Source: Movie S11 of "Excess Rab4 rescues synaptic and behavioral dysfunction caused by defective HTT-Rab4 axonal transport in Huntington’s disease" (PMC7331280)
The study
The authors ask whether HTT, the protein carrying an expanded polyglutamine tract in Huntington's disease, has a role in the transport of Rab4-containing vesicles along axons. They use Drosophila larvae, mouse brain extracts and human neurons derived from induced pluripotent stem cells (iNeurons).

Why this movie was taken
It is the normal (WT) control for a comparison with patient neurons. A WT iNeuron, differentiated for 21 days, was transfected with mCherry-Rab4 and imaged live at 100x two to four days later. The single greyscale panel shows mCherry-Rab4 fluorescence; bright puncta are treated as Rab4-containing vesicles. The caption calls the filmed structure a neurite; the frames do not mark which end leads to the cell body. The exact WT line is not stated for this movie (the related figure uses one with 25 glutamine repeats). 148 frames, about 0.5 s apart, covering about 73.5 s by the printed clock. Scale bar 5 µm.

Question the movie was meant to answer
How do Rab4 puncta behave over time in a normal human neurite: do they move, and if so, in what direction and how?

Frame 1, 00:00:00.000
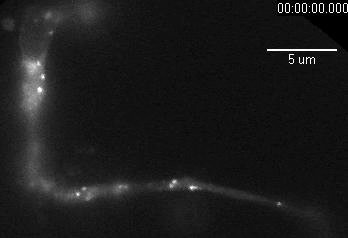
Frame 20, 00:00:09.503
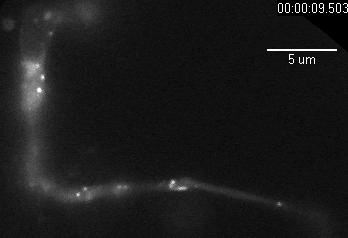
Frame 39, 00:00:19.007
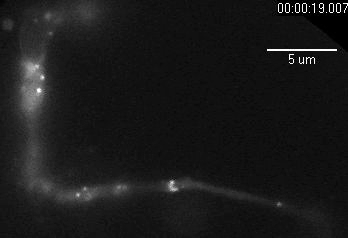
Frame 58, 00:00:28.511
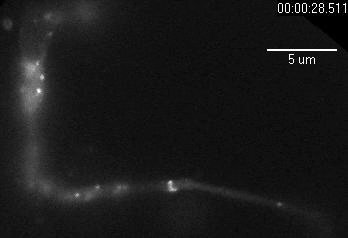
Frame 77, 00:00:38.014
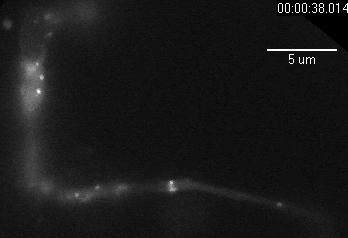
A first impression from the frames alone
The cluster closes and then reopens along the same edge, as if the bright carrier docked for a while and slowly backed out. The bright Rab4 carrier comes in along the lower edge, and by frame 39 it lies compactly under the resident puncta on the upper edge. From about frame 77 the lower arm extends back along that edge toward the thin end, while the upper part stays. By frames 134 to 148 the layout again resembles frames 17 to 20, with compact upper puncta and an elongated lower body offset toward the thin end. The notes treat this as local remodelling. Seen as one sequence, it looks like arrival, a dwell of tens of seconds and partial reversal. By the notes' distances, the way in was a run (about 0.15 µm/s) and the way out a stepwise creep several times slower, which suggests different pulling states. Whether the departing arm is the same membrane that arrived, or a piece pulled from the merged group, is inference. If real, a transient endosome contact that is later undone would fit kiss-and-run style exchange between Rab4 endosomes, but exchange is not shown.

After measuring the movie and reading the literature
A Rab4 carrier joins puncta, then backs off
In one event in one normal human neurite, a bright Rab4-marked body ran up to two stationary puncta, sat against them for roughly 20-40 seconds, and then a similar body crept about half way back along the same edge; whether any material was exchanged cannot be told.

The tests that would settle the biology cannot be run on this movie: photoconversion to follow the membrane, a second colour to detect exchange, and motor perturbation. The brightness test that could be run is ambiguous. What follows rests on one event in one neurite.

A bright Rab4 body sits alone on the lower edge of a small swelling, about 1.4 µm from two stationary puncta. Between frames 12 and 26 it runs to them at about 0.15 µm/s and rests beneath them for 20 to 40 s, depending on the distance that counts as contact. A lower body then returns toward the thin process, mainly in steps near frames 80-82 and 120-122, and regains about half the distance. By frame 134 three bodies are again visible.

This is not drift or a turning group: reference puncta shift one to three pixels, while the carrier's distance to each resident shrinks and grows several-fold. There is no splice.

The departing body is probably the arriving carrier. A lower lobe is present in 148 of 148 frames, and in 31 of 38 dwell frames a shallow dip separates it from the upper resident. But carrier and lower resident overlap too closely then to be told apart; a synthetic test fails there. The exit is elongated and stays joined to the lower resident for some 20 s, so fusion followed by pulling out of a tubule is a serious rival.

Exchange is untested. Late-to-early brightness is 0.71-0.98 for the carrier, 0.75-0.88 for the upper and 0.78-1.05 for the lower resident across backgrounds; puncta elsewhere keep 0.48-0.79. The lower resident is relatively brighter afterwards, as slight transfer would give, but so would light from the adjoining carrier and haze.

The 'different pulling states' idea is weakened. The mean return is six times slower, 0.023 µm/s, but 38 of 60 intervals are near-still; steps run at 0.05-0.10 µm/s. Run, pause, elongation and reversal occur with dynein and kinesin on vesicles without any partner (PMC10662051), although here the carrier is elongated on the way in too. True kiss-and-run was shown with two markers and genetics (PMC9359993).

The paper reports only bidirectional movement, velocities and run lengths (Fig. 5; Fig. S5). The cycle is not described. None of three other movies shows a clear full repeat, and the two larval ones could hardly have shown it.

Verdict: a real single event, best read as ordinary stop and reversal; docking and exchange remain unproved.

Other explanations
1. Fusion, then motor-driven pulling out of a tubule (about 22%). For: elongated stepwise exit, joined to L until about f115-121; L relatively brighter afterwards. Against: upper-lower dip in 31 of 38 dwell frames, though this does not exclude fusion of C with L; two residents remain near their first places.
2. Kiss-and-run with label exchange (about 10%, not shown). For: contact then partial separation; L exceeds C in 12 of 12 background/window combinations (by 0.02-0.18), and in 11 of 12 exceeds U by 0.03 or more; fit 0.88 vs 0.67. Against: U, C and L overlap given the background; L is the body most contaminated by C's flank and neurite haze; the first aperture set gave 0.76-0.84 for all three. One colour cannot show exchange.
3. Departing arm is a resident or a third vesicle (about 5-8%). Faint movers do reach and leave the cluster but are far dimmer; both residents remain.
4. Rigid rotation, drift, focus or splice (under 3%).

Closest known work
Nearest: PMC10662051 (opened by passages): vesicles with dynein and kinesin-3 run, pause and reverse; a pause at 7-49 s with elongation precedes reversal. Same: tens-of-seconds pause, reversal, elongation. Differs: in vitro, no partner organelle.
PMC9359993 (opened by passages): kiss-and-run of Rab5 and Rab11 vesicles on SNX1 endosomes, residence in multiples of 4 or 7 s. Differs: two markers, genetics, cargo flow; not neurons, not Rab4.
PMC9845747 (review, opened by passages): Rab4 endosomes carry dynein and kinesins; three bidirectional models.
PMC13070254 (opened by passages): moving and stationary Rab4 vesicles in fly axons; no contact cycle in passages read; cites Skjeldal 2012 on fusion-induced tubule formation and fission (title only, not opened).
PMC7873188 (abstract only): pauses at microtubule ends.
Left as new: one Rab4 example in a human neurite with resident puncta beside the turning point; no new mechanism.

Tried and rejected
Rejected as causes: drift, rigid rotation, splicing, saturation. Coupled stepping of U and C: correlation 0.12-0.14 over f70-147, no tight coupling. Lobe brightness in the dwell: abandoned after the synthetic control; fitted U/L swings 0.75-2.14 as lobes blend. 'All three keep the same brightness': withdrawn, since L depends on background (0.78-1.05). Whole-cluster box ratio 1.02 conflicts with bleaching; its background falls too, so it was not used, but it is a result against a simple bleaching account. Carrier flux jumps about 25% when it starts to move (f1-12 4141, f13-19 5267), so flux is shape-dependent. Matching Fig. 5c in time to this movie: suggestive only. First crops missed the cluster; part of a check failed and was rerun.

